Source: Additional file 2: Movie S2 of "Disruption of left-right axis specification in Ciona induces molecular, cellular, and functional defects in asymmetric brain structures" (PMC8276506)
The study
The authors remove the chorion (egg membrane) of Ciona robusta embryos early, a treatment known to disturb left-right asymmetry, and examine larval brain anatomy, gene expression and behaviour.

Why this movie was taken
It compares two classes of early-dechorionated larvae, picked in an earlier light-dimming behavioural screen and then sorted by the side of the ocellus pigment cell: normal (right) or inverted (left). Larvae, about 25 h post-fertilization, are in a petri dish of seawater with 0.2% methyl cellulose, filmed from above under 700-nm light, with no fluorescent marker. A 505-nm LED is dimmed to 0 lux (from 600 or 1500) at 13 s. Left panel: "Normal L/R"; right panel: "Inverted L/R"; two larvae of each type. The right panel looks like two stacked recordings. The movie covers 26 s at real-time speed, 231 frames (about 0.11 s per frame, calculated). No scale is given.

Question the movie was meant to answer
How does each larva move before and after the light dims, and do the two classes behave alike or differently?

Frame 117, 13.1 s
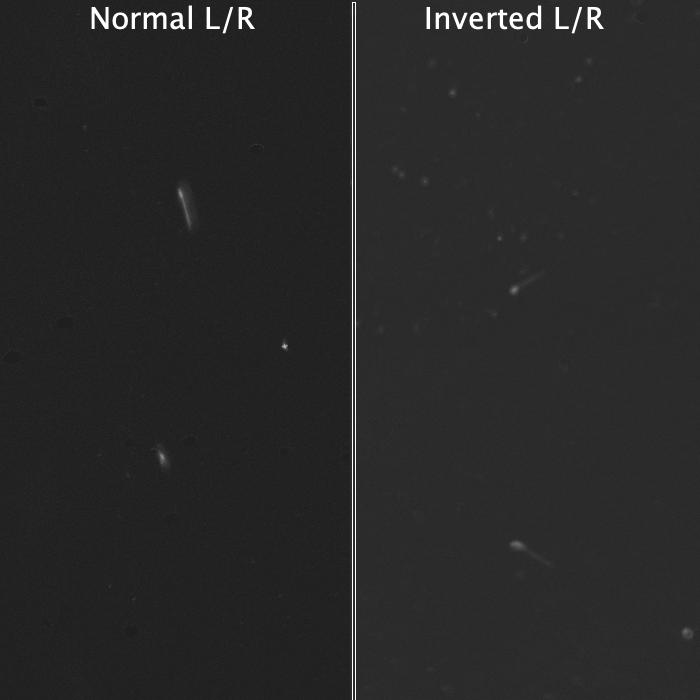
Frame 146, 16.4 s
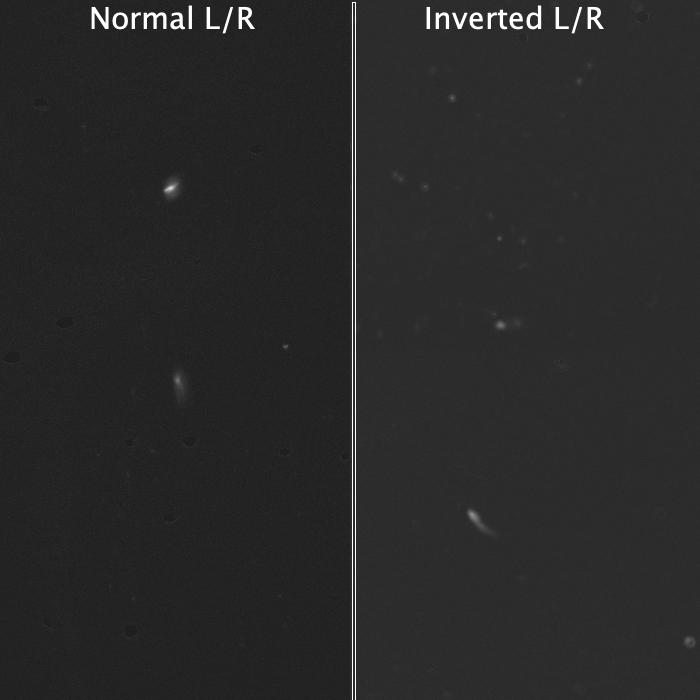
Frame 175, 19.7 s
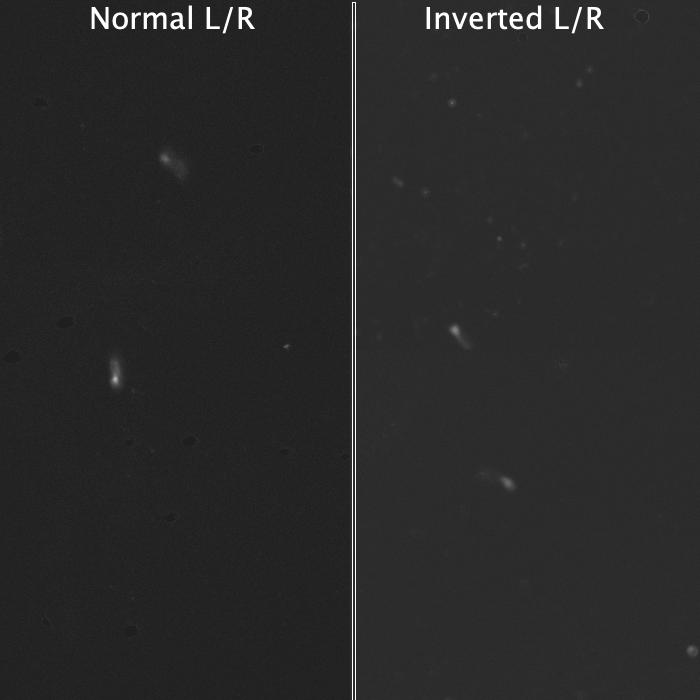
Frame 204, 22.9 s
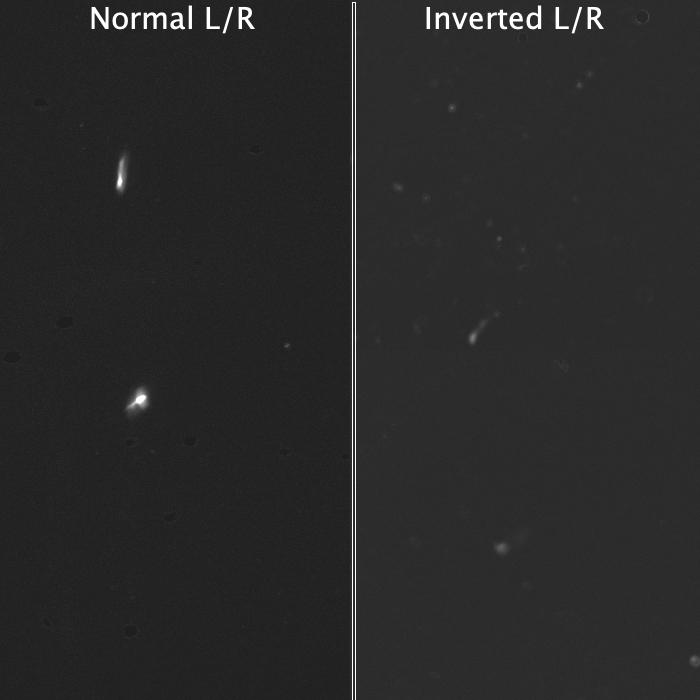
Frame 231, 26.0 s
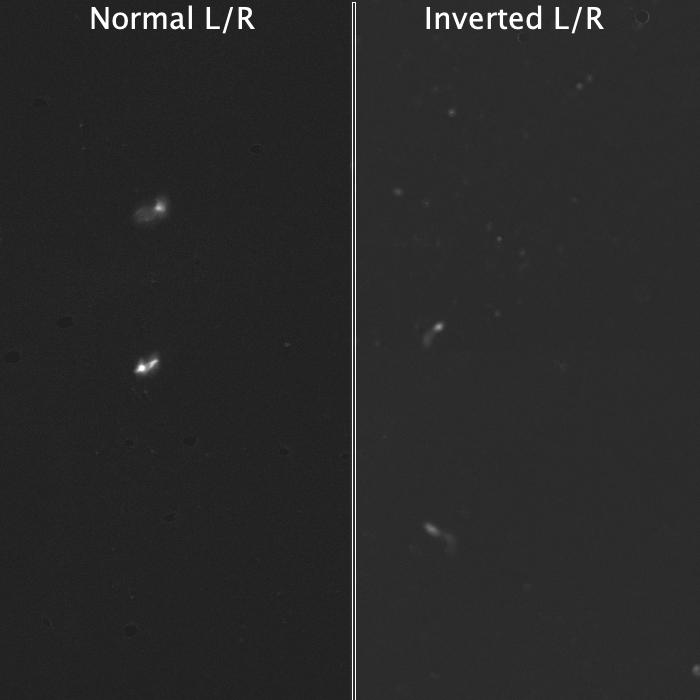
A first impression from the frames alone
Each larva closes a loop after dimming, and the two classes circle in opposite senses. The sheets show that these are closed turns, not loose curves. The lower normal larva heads up, left, down, right, up and left again, so by 26.0 s it is almost back at its 17.7 s position. The upper normal larva points obliquely up-right at 17.7 s and again at 26.0 s, after turning through left, down and right. Both normal larvae therefore make about one counterclockwise turn in roughly 8 s. The lower inverted larva makes one clockwise turn between about 15.6 and 26.0 s, and the upper inverted larva repeats its clockwise heading cycle in about 5 s. Known work reports a leftward bias in dimming swims of normal larvae (PMC6499539). Inference: mirrored left-right drive from the brain or motor ganglion could mirror the turn. Alternatives are chance (two larvae per class), an opposite dorsal or ventral side facing the camera, or tail or trunk curvature left by dechorionation.

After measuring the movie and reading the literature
Mirror-image larvae circle the opposite way in dark
When the light goes out, sea-squirt larvae with a normal brain layout mostly swim in counterclockwise circles and larvae with a mirror-image layout mostly swim clockwise, which is exactly what the authors already report and plot.

The observation is real, but it is the headline result of the source paper.

I followed the four larvae from just after the light dims to the end of the movie. Before dimming they are nearly still. Afterwards 2 of 2 normal larvae turn counterclockwise and 2 of 2 inverted larvae clockwise. Between 17.6 and 25.5 s, the path heading of the normal larvae rotates by about +290 to +300 degrees, while that of the inverted larvae rotates by about -280 and -450 degrees. The sign is the same at three smoothing widths. In three larvae the head-tail axis rotates with the path, so this is true turning rather than drift of the water; the upper normal larva barely moves at first, which makes its early path heading unusable. Three of four larvae cross or nearly return to their own path. The upper normal larva does not quite close its circle, so 'each larva closes a loop' is a little too strong. No near-identical frames suggest repeats.

The source paper says exactly this. Its abstract states that normal larvae respond with counterclockwise and inverted larvae with clockwise swims. Its Results count 14 of 16 counterclockwise swims from six normal larvae and 15 of 19 clockwise swims from five inverted ones, and name this movie as the example. Figure 8f,g plots swims with arrows marked CCW and CW; the two normal swims match my tracks. A leftward bias in dimming swims was already known. Nothing new remains.

What is untested is the cause. Pigment side went with the side of brain gene expression, and AMPA receptor expression in the motor ganglion was reversed in the four reversed selected larvae examined (pattern in Fig. 6), so a mirrored motor drive is reasonable. It is inference: no motor-ganglion manipulation is reported, and a mirrored body or muscle asymmetry would predict the same swims. Left-right differences in tail muscle fibrils have been described. I measured the resting bend: it is slight and its sign matches the later turn in only 1 of 4 larvae, against a fixed-bend explanation, but only one larva is measured along its whole length. The swims are repeated trials of few animals, and which side of each larva faced the camera cannot be seen.

The other movies cannot test the class difference. The touch movie shows one larva circling in a sense that reads counterclockwise; the gravitaxis movie is filmed from the side.

One leftover: the upper normal larva pivots almost on the spot before circling. It is a single event, and tilt could explain it. Verdict: confirmed, already in the source paper, low interest.

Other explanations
1. Chance with two larvae per class: in this movie alone, four-of-four agreement with a predicted direction has p = 1/16; the paper's 14/16 against 15/19 makes it unlikely. ~3%.
2. Camera view of dorsal versus ventral side, or roll: would have to differ systematically between classes. Not resolvable here (larvae too small). ~5%.
3. One panel flipped in assembly: cannot be excluded from pixels, but the text scores the same directions over many swims. ~2%.
4. Fixed bend of trunk or tail, or mirrored muscle or body shape following the same axis: the resting-bend sign matched the turn in only 1 of 4 larvae and the bends are slight, against a gross bend, but three of the four measurements are poor. Subtle mechanical asymmetry remains open, ~20% as a contributor. PMC8688927 describes left-right asymmetric myofibrils in Ciona tails; it also cites work in another ascidian finding body-shape asymmetry too subtle to explain body rotation.

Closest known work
PMC8276506 (source, opened): same movie, same result, larger sample; nothing is left as new. PMC6499539 (opened, passages): dimming gives tortuous, leftward-biased swims, citing Salas 2018; no reversed larvae in the passages returned. PMC5140270 (opened, passages): sided connectome, predicts fixed-side unilateral flicks; calls the shadow response symmetrical, which differs; no inversion test in the passages read. PMC8688927 (opened, passages): myofibril left-right asymmetry and summary of spiral or erratic circular swimming; no inversion test in the passages read. PMC11419600 (opened, passages): dimming evokes circular swimming, cites the left-only AMPAR. Salas 2018 itself was not found by search and not opened.

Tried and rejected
Checked duplicate or spliced frames (none near-identical), smoothing dependence of the turn angle (sign unchanged), path heading against body axis (agree in three larvae; in the normal upper larva path heading is unreliable before ~17 s), movement before dimming and resting bend as a cause (sign matches 1 of 4, weak measurement). Automatic peak-picking in Movie S3 failed (locked onto background glints); only the time-coloured projection in a check was usable, read by eye. Movie S1 was viewed but not tracked.

